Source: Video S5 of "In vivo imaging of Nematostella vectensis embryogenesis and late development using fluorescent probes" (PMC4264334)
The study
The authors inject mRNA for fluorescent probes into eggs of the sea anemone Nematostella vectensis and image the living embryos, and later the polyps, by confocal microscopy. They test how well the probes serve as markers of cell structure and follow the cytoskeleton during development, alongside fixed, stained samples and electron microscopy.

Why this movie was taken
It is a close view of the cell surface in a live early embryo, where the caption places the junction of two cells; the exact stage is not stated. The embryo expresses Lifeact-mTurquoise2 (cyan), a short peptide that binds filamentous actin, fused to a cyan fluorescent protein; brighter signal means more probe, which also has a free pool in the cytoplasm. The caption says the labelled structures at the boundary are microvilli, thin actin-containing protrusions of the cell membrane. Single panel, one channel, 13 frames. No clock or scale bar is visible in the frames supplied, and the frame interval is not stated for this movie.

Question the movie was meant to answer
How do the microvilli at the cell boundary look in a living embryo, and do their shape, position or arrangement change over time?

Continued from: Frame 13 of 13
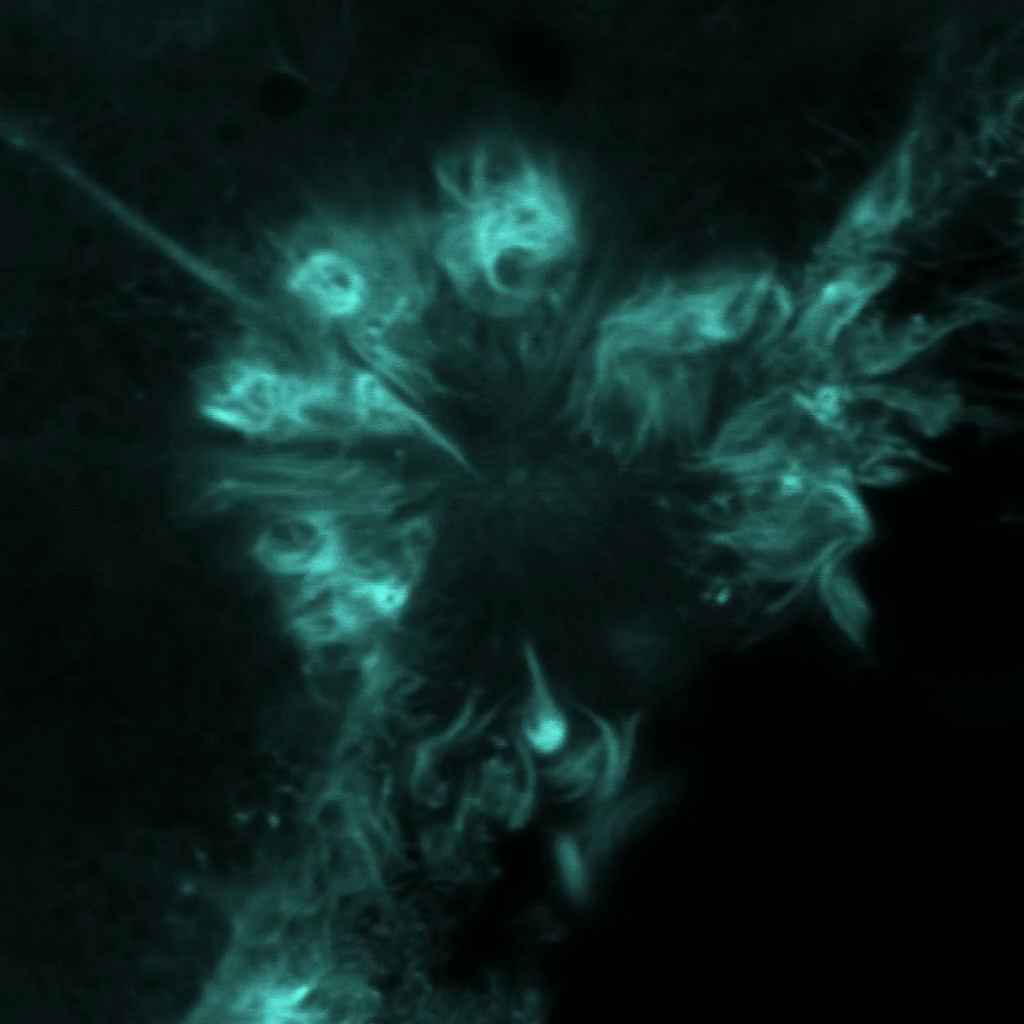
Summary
The cells of this early *Nematostella* embryo carry long, actin-supported protrusions where their surfaces meet, and these keep rearranging while their overall radial layout holds. In frame 1, slender fingers, bundles and looped strands point toward a dim centre crossed by faint actin lines. By frame 4 many tufts have rounded outer heads. Around frame 8, a stalk beside the open space bends into a crescent while its neighbour forms a hairpin. By frame 10 the crescent has loosened, to curl again in frame 11, and ovals and a leaf-shaped sheaf occupy the opposite flank. In frame 13 a compact, ball-tipped stalk and dense rings coexist with loose, wavy fans. Neighbouring tufts change out of step, and the centre never closes, which favours local remodelling over one collective contraction. Fingers probably stick together, slide, bend and coil, with actin turnover altering their lengths. Times can be given only as frame numbers, since the interval is unknown; a step in brightness of the whole field at frame 4 is not a change in the protrusions.

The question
The movie answers this partly. The microvilli appear as flexible fingers, often gathered into tapered tufts, loops, rings or sheaves (frames 1, 4 and 10). Their shape and local grouping clearly change. Beside the open space, one tuft goes from a fan (1) to a bent tuft (4), teardrop (6), crescent (8 and 11) and probably a short rod (12 and 13), while its neighbour goes from small curled strands (5) to a hairpin (8) and a ball-tipped stalk (12 and 13); individual fingers cannot be tracked throughout. Their general position and radial arrangement persist in all these frames. The movie cannot give rates or lengths without a time or space scale, nor separate growth from movement through focus. Lifeact shows actin, not membrane, so some loops could be folds. Lifeact also competes with cofilin and myosin for actin (PMC7717565), so the probe itself might alter bundling.

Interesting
1. Tufts concentrate actin into rings and a ball, and some loosen again (frames 4, 10, 13). As the teardrop becomes the ball (11 to 12), its head gains about half again as much signal, its neck loses about half, and the total stays nearly constant, as winding of existing filaments predicts. Confidence is moderate for coiling, low for mechanism. In filopodia of cultured cells, twist can coil the core, and losing myosin V or X, but not the formin mDia1, affected rotation (PMC8960877). Fast three-dimensional imaging with those myosins reduced would test it here.

2. Protrusions converge on a dim centre crossed by faint radiating actin, and several apparent cell borders lead toward it. More than two cells may meet here, or cortical tension may align the fingers. The geometry is clear, but either reading is uncertain. A membrane marker and z-stack would identify the cells; laser cuts would test tension.

3. Labelled protrusions spread over the surface next to the boundary on the flank nearest the open space: they cover about a fifth of it in frames 5 to 7, over half in frame 12 and half in frame 13, when they are gathered into pointed fans. Cytoplasmic signal stays level, so this is not general brightening. Short microvilli may be lengthening or sticking together. Confidence is low for the cause, because protrusions may enter the focal plane. Repeated z-stacks with membrane and actin markers would distinguish these.

